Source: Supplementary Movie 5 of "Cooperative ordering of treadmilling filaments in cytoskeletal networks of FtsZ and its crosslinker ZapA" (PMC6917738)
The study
The authors work without cells. They put purified FtsZ, its membrane anchor FtsA, ATP and GTP on a flat supported lipid bilayer, where FtsZ forms treadmilling filaments (adding subunits at one end and losing them at the other). They test what the FtsZ-binding protein ZapA does to the filament network, to its dynamics and to single molecules.

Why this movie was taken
It is the single-molecule experiment on FtsZ. A trace (under 2 nM) of Cy5-labelled FtsZ (red) is mixed into 1.5 µM Alexa488-labelled FtsZ (cyan). Cyan shows the filament network as a whole; red spots are individual FtsZ molecules. Left panel: without ZapA. Right panel: with ZapA (6 µM according to the matching figure). TIRF microscopy, which images only close to the membrane. The printed clock runs from 0.0 to 49.5 s over 100 frames, about 0.5 s apart. Scale bar 10 µm.

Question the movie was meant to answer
How long do single FtsZ molecules stay in the membrane-bound filaments, and does ZapA alter this?

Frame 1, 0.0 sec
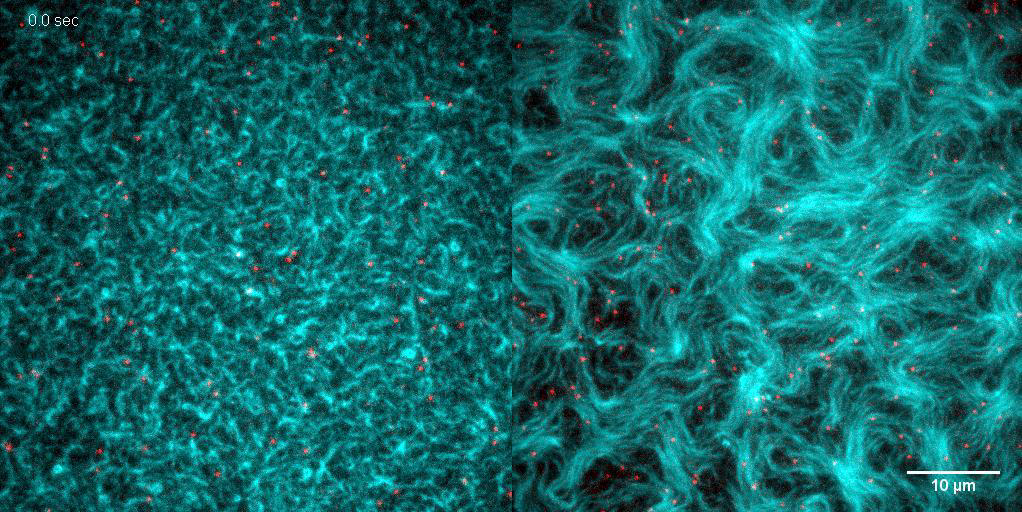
FtsZ, the bacterial tubulin homologue, has here assembled on a flat membrane into two differently organised networks. GTP-bound FtsZ polymerises into protofilaments, and FtsA, which inserts an amphipathic helix into the bilayer, tethers them by binding FtsZ's C-terminal tail. GTP hydrolysis destabilises subunit contacts, so filaments gain subunits at one end and lose them at the other. In other work, each subunit stays in place while the filament treadmills past it, so its residence time reflects filament length and turnover. ZapA, known as a tetramer that bridges FtsZ filaments, could slow that exchange or merely align filaments that still turn over freely.

Without ZapA, Alexa488-FtsZ forms a dense mesh of short, curved filaments or small bundles, with some arcs and small rings. With ZapA, it forms long, gently curving bundles that run side by side, merge into broad streams and enclose FtsZ-poor gaps, as crosslinking would predict. Cy5-FtsZ, fewer than about one subunit in 750, appears as isolated spots in both networks, sparse enough to follow individually. Some spots with ZapA lie in the gaps, perhaps on sparse filaments or stuck to the membrane. One frame cannot show residence times; later, a vanishing spot could mean either dissociation or bleaching.

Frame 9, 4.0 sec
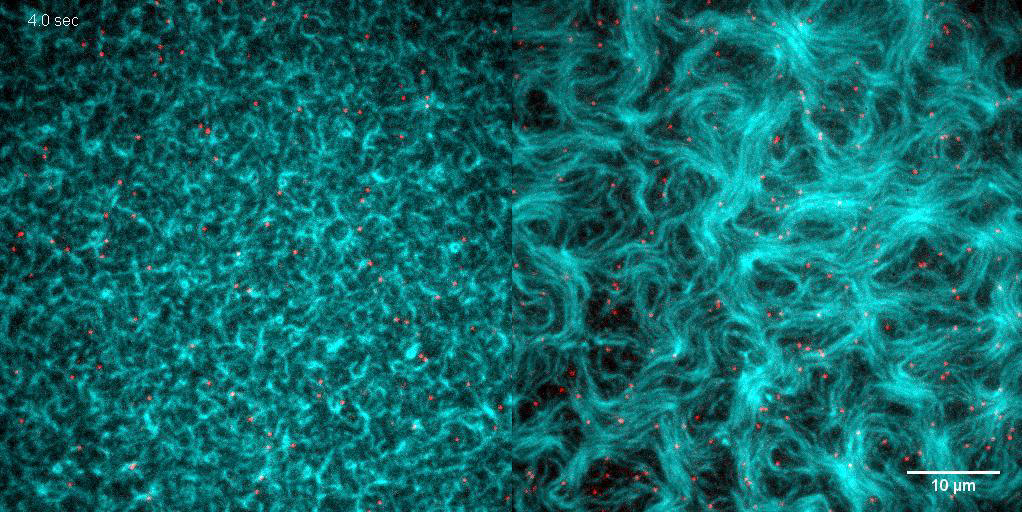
Individual FtsZ molecules are already exchanging in both networks, but only the network without ZapA visibly reorganises. There, many short curved filaments and arcs have changed shape or been replaced within 4 s, while a few compact bright structures persist. Treadmilling probably contributes, though weakly crosslinked filaments may also bend or shift sideways. With ZapA, the broad streams, junctions and gaps keep almost the same layout, consistent with crosslinks holding neighbouring filaments in register.

That stable layout does not mean frozen subunits: Cy5-FtsZ spots appear and vanish along the ZapA bundles too. New spots show molecules arriving at the membrane, which bleaching cannot explain. Without ZapA, several spots stay put for seconds while the surrounding mesh changes, and one of a close pair disappears by 4.0 s, as expected if subunits stay stationary within treadmilling filaments. Spots in the ZapA gaps also change, so not all are permanently stuck. About a third of the starting molecules stay in place for the full 4 s in both networks (32 of 104 without ZapA, 57 of 161 with it), so ZapA does not visibly lengthen residence here.

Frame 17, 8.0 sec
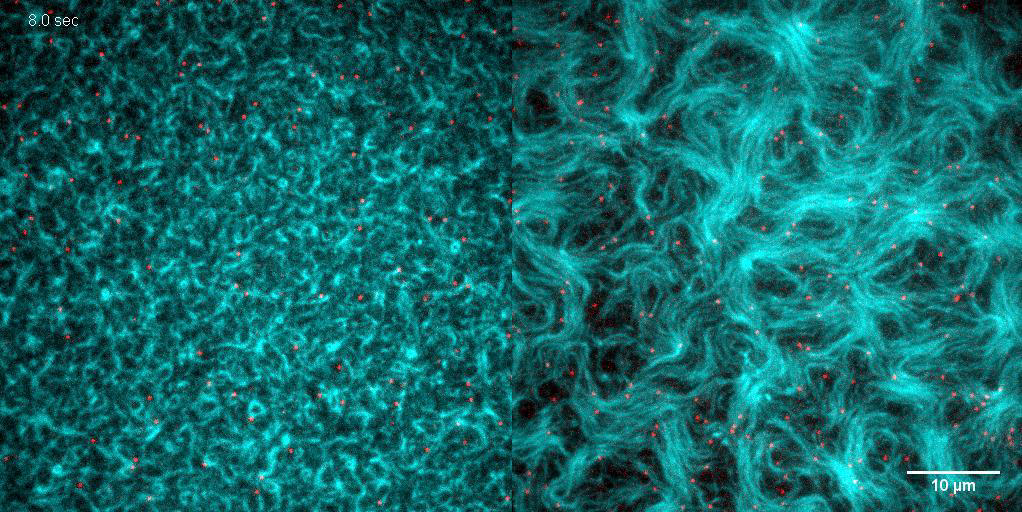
FtsZ subunits are turning over one by one while the surrounding filaments rearrange. Without ZapA, at least five Cy5-FtsZ molecules hold the same position from 4.0 to 8.0 s, although most curved filaments nearby change shape. This strengthens the view that a subunit stays put while its filament treadmills; a molecule carried along would have shifted. Three molecules that arrive by about 5.5 s are also still in place at 8.0 s. Two close neighbours vanish separately, one by 6.0 s and the other by 7.5 s, as expected for independent loss, through dissociation or bleaching. A small ring assembles: no ring is there at 4.0 s, but it is closed by about 6.0 s and keeps its outline to 8.0 s, probably because a curved filament met its own tail and could then treadmill round a closed path.

With ZapA, the broad streams and gaps keep their layout, yet most Cy5-FtsZ spots lie at different sites from 4 s earlier. So a stable bundle architecture still allows subunit exchange. The share of molecules held continuously for these 4 s is similar in the two networks, 39 of 112 without ZapA and 59 of 183 with it.

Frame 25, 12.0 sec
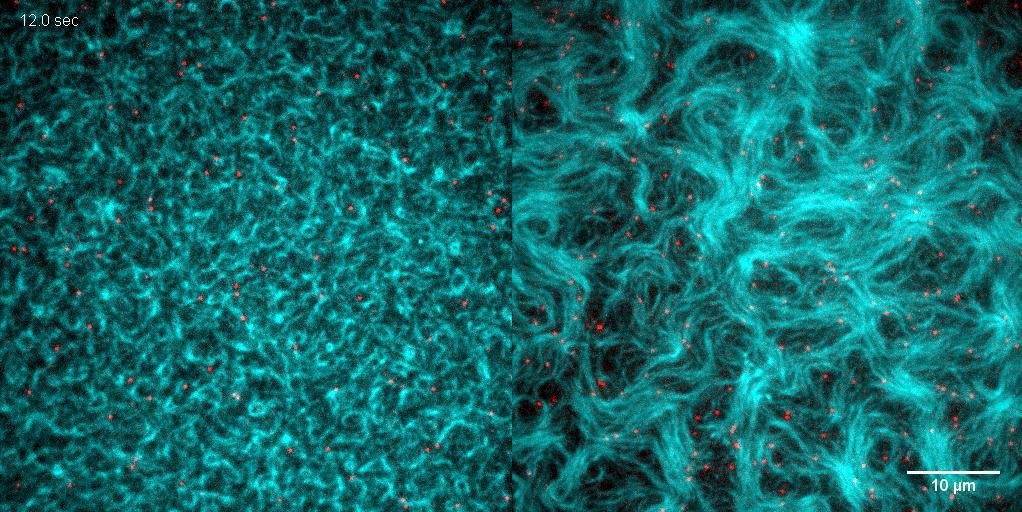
FtsZ subunits without ZapA now show a wide spread of residence times. At least six Cy5-FtsZ molecules stay fixed throughout these 4 s while the curved filaments around them change. Others arrive and are lost within about 2 to 3 s, and at least three that arrive by 10.0 s remain at 12.0 s. If a subunit leaves when the depolymerising end reaches it, filaments of different lengths would give such a spread; fragmentation or bleaching could account for some short stays.

The small ring keeps its outline while a molecule beside it goes. That Cy5-FtsZ molecule was bound before the ring formed and disappears between 10.5 and 11.0 s, but it sat about 0.6 µm outside the middle of the rim, so it probably belonged to a neighbouring filament. Its loss therefore says little about subunit turnover within the ring.

With ZapA, the streams, junctions and gaps again keep their layout, while molecules appear and vanish among them. About a third of the molecules stay continuously through these 4 s, 52 of 163 against 37 of 118 without ZapA. So several-second stays occur in both networks at similar frequency, and no trapping of subunits by ZapA is visible.

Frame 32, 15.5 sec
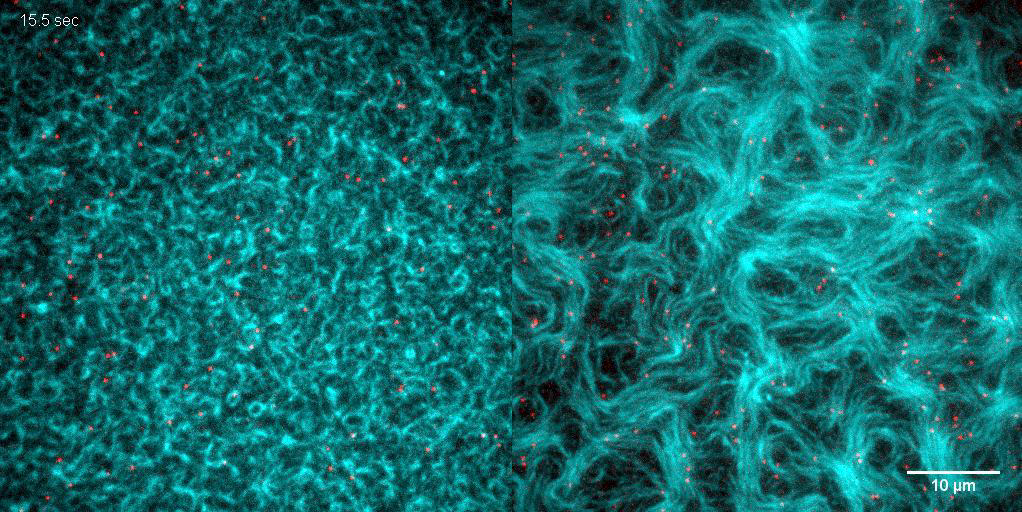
Without ZapA, neighbouring FtsZ subunits in the same patch of mesh are lost independently, so turnover there looks stochastic rather than a wholesale collapse of filaments. Of a close pair of Cy5-FtsZ molecules, one is gone by 14.0 s while the other remains through 15.5 s. A bright double spot near the small ring also dims to a weaker single one by 15.0 s, probably from loss of one of two labelled subunits, through dissociation or bleaching. At least three other molecules hold position throughout, and two that arrive by 13.0 s are still present at 15.5 s, while the short filaments around them keep changing shape. The ring persists.

With ZapA, the broad streams and gaps remain in place. Several sites are labelled at both ends of the interval, but many others gain or lose a molecule. FtsZ exchange therefore continues within the stable bundles, with no evident build-up of long-lived molecules so far.

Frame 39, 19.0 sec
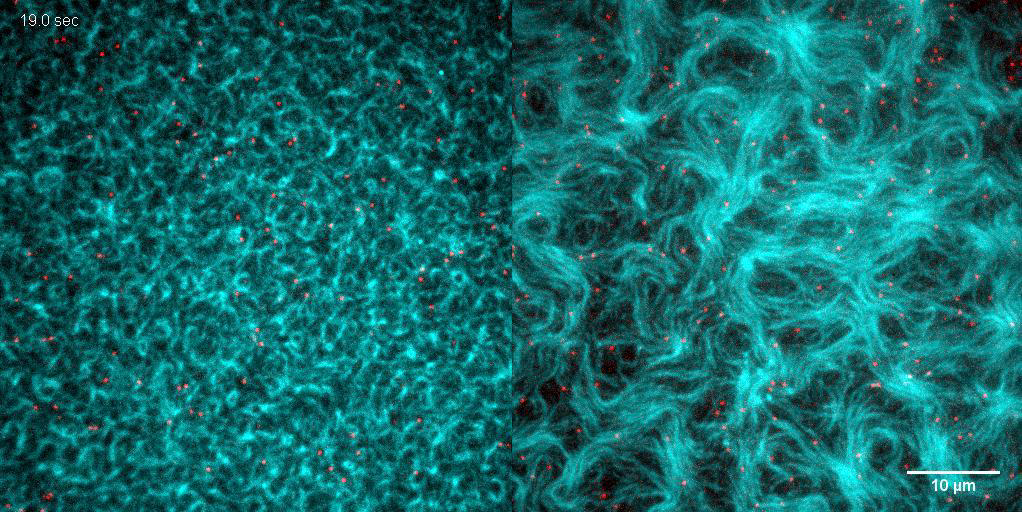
Without ZapA, small FtsZ rings outlast a subunit bound in one of them. Of two neighbouring rings, a small oval one carries a Cy5-FtsZ molecule on its rim until 17.5 s and has lost it by 18.0 s, yet its compact oval outline is still recognisable at 19.0 s. The other ring flattens and gains a bright side branch, but its open centre also remains. Renewal of subunits in a lasting closed assembly would explain this, although the single dye might have bleached. Closed paths can evidently bend or be indented without coming apart.

One apparently stable pair of molecules is really a case of replacement: a third arrives beside them by 16.5 s, and one original is gone by 18.0 s, leaving the other original and the newcomer. The new subunit probably joined a different stretch of filament close by. At least four other molecules hold position throughout while filaments around them change, again favouring stationary subunits.

With ZapA, the streams and gaps stay in place while many labelled sites change, so exchange continues without visible loss of bundle architecture.

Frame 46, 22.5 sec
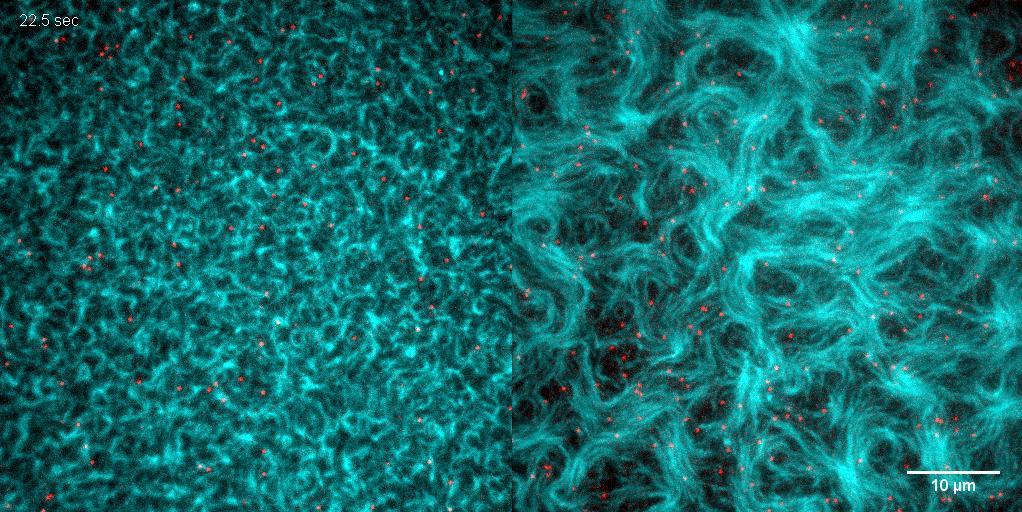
Without ZapA, FtsZ subunits close enough to share the same patch of mesh leave one after another. Of three clustered Cy5-FtsZ molecules present through 21.0 s, one is gone by 21.5 s and a second by 22.0 s, while the third stays put through 22.5 s. This could reflect depolymerising ends reaching them at different times, but the order does not sweep clearly along one visible filament, and bleaching could remove a molecule too. At least seven other molecules hold position throughout, two more arrive by 21.0 s and remain, and another stays only about 2 s, adding to the wide spread of residence times. The two neighbouring rings now come apart. The oval one fades after 19.5 s, and the larger one, recognisable for about 15 s since it closed near 6 s, loses its open centre by 21.5 s and leaves irregular strands, probably by opening or breaking. So a closed path lasts longer than most subunits but is not permanent.

With ZapA, the streams and gaps persist. Many molecules hold position and many others change, so crosslinked bundles still exchange subunits without obvious trapping.

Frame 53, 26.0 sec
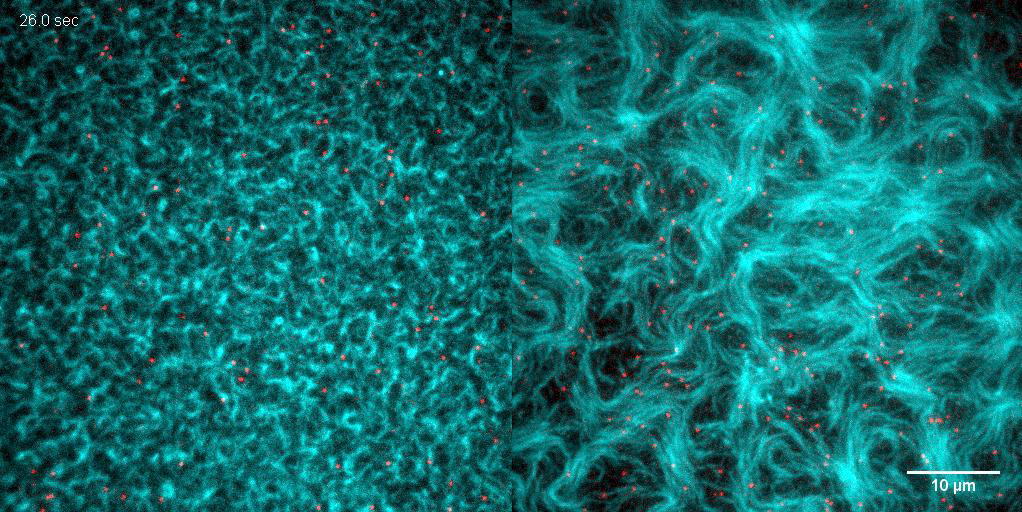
Without ZapA, a persistent FtsZ assembly again outlasts one of its own subunits. A Cy5-FtsZ molecule sits on a compact, FtsZ-rich spot at 22.5 s and is gone by 24.0 s, while the compact structure remains at 26.0 s. Renewal of subunits within a lasting assembly would explain this, though bleaching of the single dye would look the same. Nearby, one of two adjacent molecules is lost by 25.0 s and the other by 26.0 s, while at least four others in the same patch hold position throughout. Another molecule arrives by 23.5 s and leaves by 25.5 s; a stay that short suggests it joined near a shrinking end or on a short filament. Meanwhile the mesh keeps rebuilding, and a prominent arc at 22.5 s is no longer recognisable.

With ZapA, the streams and gaps hold their layout. Some labelled sites persist across the interval and many change, so this interval adds no sign that crosslinking traps subunits.

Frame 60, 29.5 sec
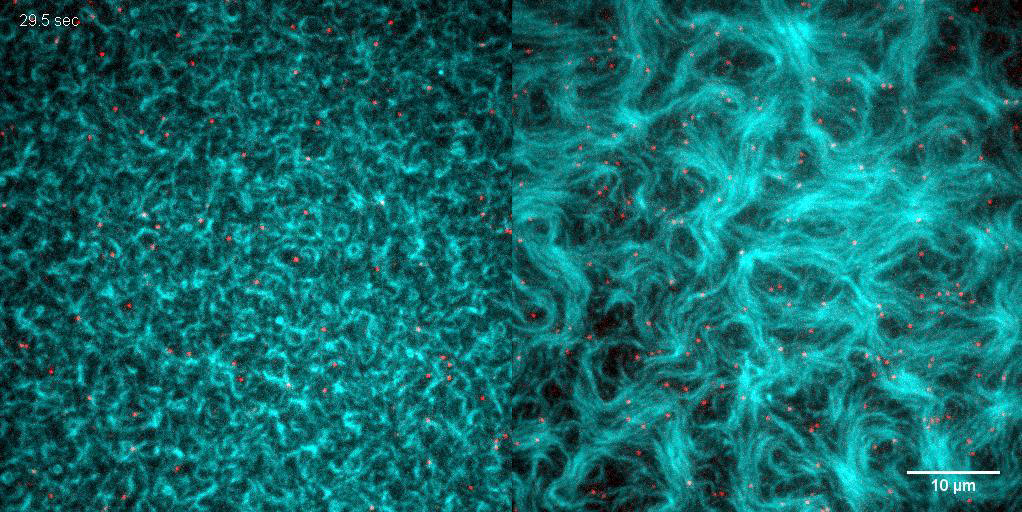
Without ZapA, FtsZ subunits join and leave within the same small patch of mesh while others nearby stay bound. A fourth Cy5-FtsZ molecule arrives beside a cluster of three by 27.0 s and is gone by 29.5 s. One of the originals is lost by 28.5 s, yet the other two hold position to 29.5 s. The short-lived newcomer leaving before longer-bound neighbours argues against orderly loss by age across the patch. It would fit several filaments, each with its own shrinking end, although bleaching could also remove single spots. At least six molecules in this region stay fixed throughout. Two adjacent small rings, both distinct by 27.0 s, also persist as the surrounding curved filaments reshape. The finer-looking mesh at the end probably reflects focus rather than filament thinning, since the whole field shifts slightly and changes in sharpness at about 29 s.

With ZapA, the streams and gaps keep their layout. Many molecules hold position and many others change, again showing exchange without evident trapping.

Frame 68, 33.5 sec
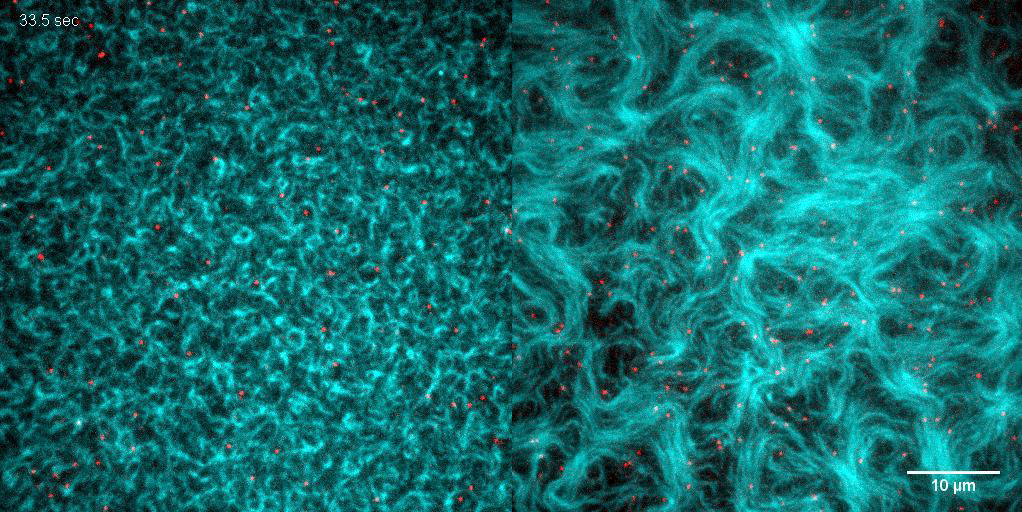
Without ZapA, FtsZ filaments continue to form new arrangements around subunits that do not move. A small ring becomes distinct by 31.5 s and lasts to 33.5 s, probably because a curved filament closed on itself. The Cy5-FtsZ molecule beside it held the same place from 29.5 s and is lost by 32.5 s while the ring remains.

At least seven other molecules nearby stay fixed throughout, whereas one that arrives by 31.0 s is gone by 33.0 s. Two neighbours about 2 µm apart are lost within a second of each other: one is gone by 32.0 s, when the other has dimmed, and the second by 32.5 s. FtsZ grows at about 60 nm per second in a related membrane system (PMC5979038), so one shrinking end could not sweep that distance in the time. Across the movie, neighbours 1 to 2.5 µm apart vanish in the same half second no more often than molecules 10 to 15 µm apart, so chance explains this near-coincidence best. Another nearby pair loses only one member.

With ZapA, the streams and gaps persist while many labelled sites change, so subunits still exchange within stable bundles.

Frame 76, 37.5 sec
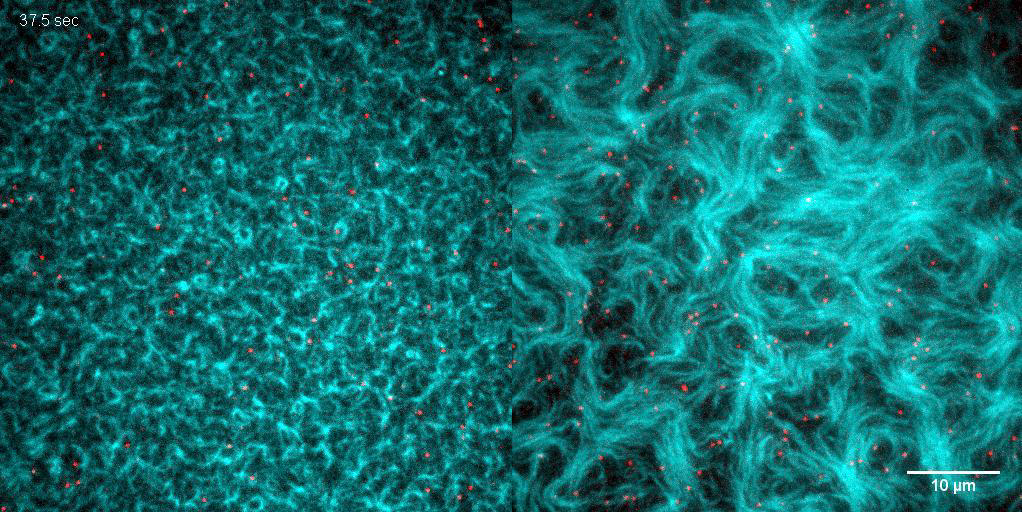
Without ZapA, new FtsZ subunits join a patch of mesh together but do not leave together. Two Cy5-FtsZ molecules appear by 35.0 s, each about 2 µm from a long-bound resident. One is lost by 37.0 s, while the other and the resident stay put to 37.5 s, so time since arrival alone does not set departure. Independent shrinking ends or random breakage would explain this, as could bleaching. A small ring beside them becomes distinct by 35.5 s and persists, perhaps through closure of a curved filament. At least eight molecules nearby hold position throughout.

Elsewhere, a molecule is lost by 35.0 s and another lands about 0.7 µm away by 37.0 s, so spots matched only at the two ends of an interval could be different molecules.

With ZapA, the streams and gaps persist while many labelled sites change. Following spots through every half-second step shows that many stays are genuine: 59 of 180 molecules hold position for the full 4 s, against 38 of 111 without ZapA. Subunits therefore stay about equally long in both networks over this interval.

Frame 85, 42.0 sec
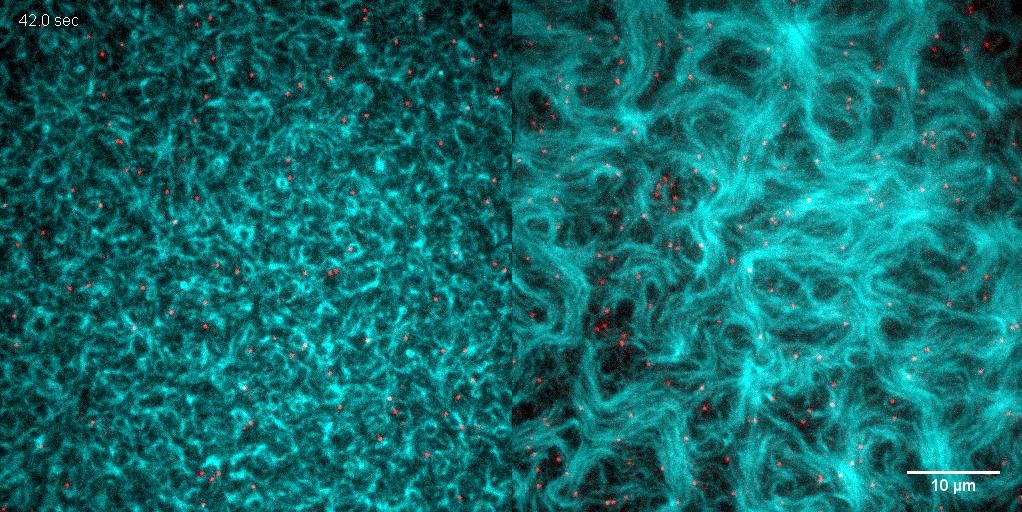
Without ZapA, FtsZ subunits turn over around stable neighbours. Of three nearby Cy5-FtsZ molecules present at 37.5 s, two are lost by 38.0 s. The third stays put to 42.0 s, joined by new neighbours by 39.0 and 40.0 s that also remain. Elsewhere, a molecule arrives about 1 µm from a resident by 41.0 s, and the resident is gone by 42.0 s. Separate filaments growing and shrinking within micrometres of each other would explain this, although bleaching could contribute to the losses. At least five molecules in this region hold position throughout, and two rings persist while curved filaments around them reshape.

With ZapA, the streams stay in place, yet several molecules collect in one FtsZ-poor gap, with at least five there by 42.0 s. This fits subunits joining sparse filaments or binding FtsA directly, so gap events may not report residence in crosslinked bundles. Spots are also easier to see over gaps than over bright streams, so their apparent enrichment there should not be read as preferential binding.

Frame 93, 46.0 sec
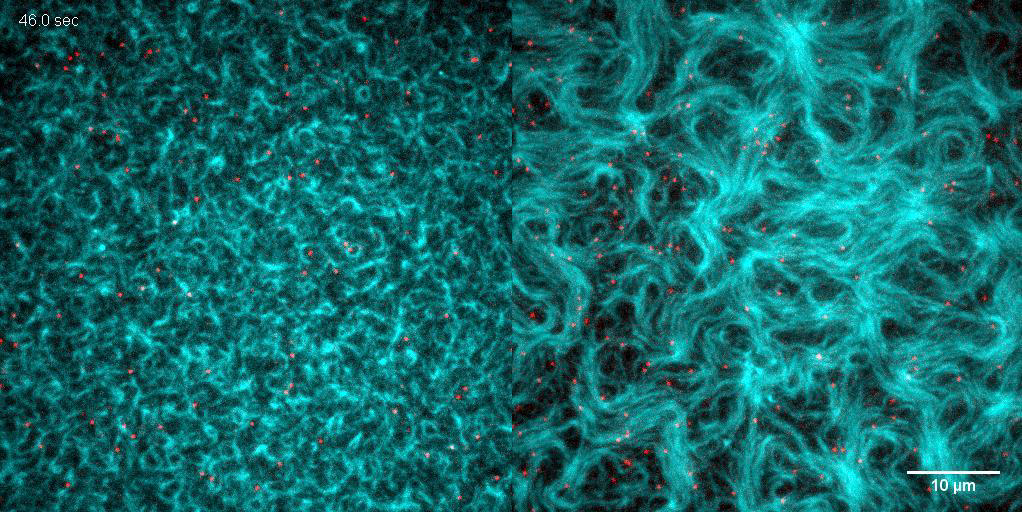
Without ZapA, FtsZ filaments reorganise around subunits that stay bound. A small ring clear at 42.0 s bends into a hook-like outline by 46.0 s, while the Cy5-FtsZ molecule at its edge remains and a second labelled subunit joins within about 1 µm by 44.5 s and also stays. The ring seems to deform or partly open without releasing its subunits. At least five others hold position throughout. Two molecules that arrive by 43.5 s are gone by 45.5 s, whereas three arriving in the same period remain at 46.0 s. A close pair, bound together until 45.5 s, then loses one member, so even subunits under 1 µm apart need not share a fate, though bleaching could explain this loss.

With ZapA, the streams hold their layout while the cluster in the FtsZ-poor gap largely disperses, so most of those molecules were not permanently stuck. Fine strands are discernible there by 46.0 s, supporting binding to sparse filaments, but this field comes into sharper focus between about 44.0 and 45.5 s, so the strands need not be new.

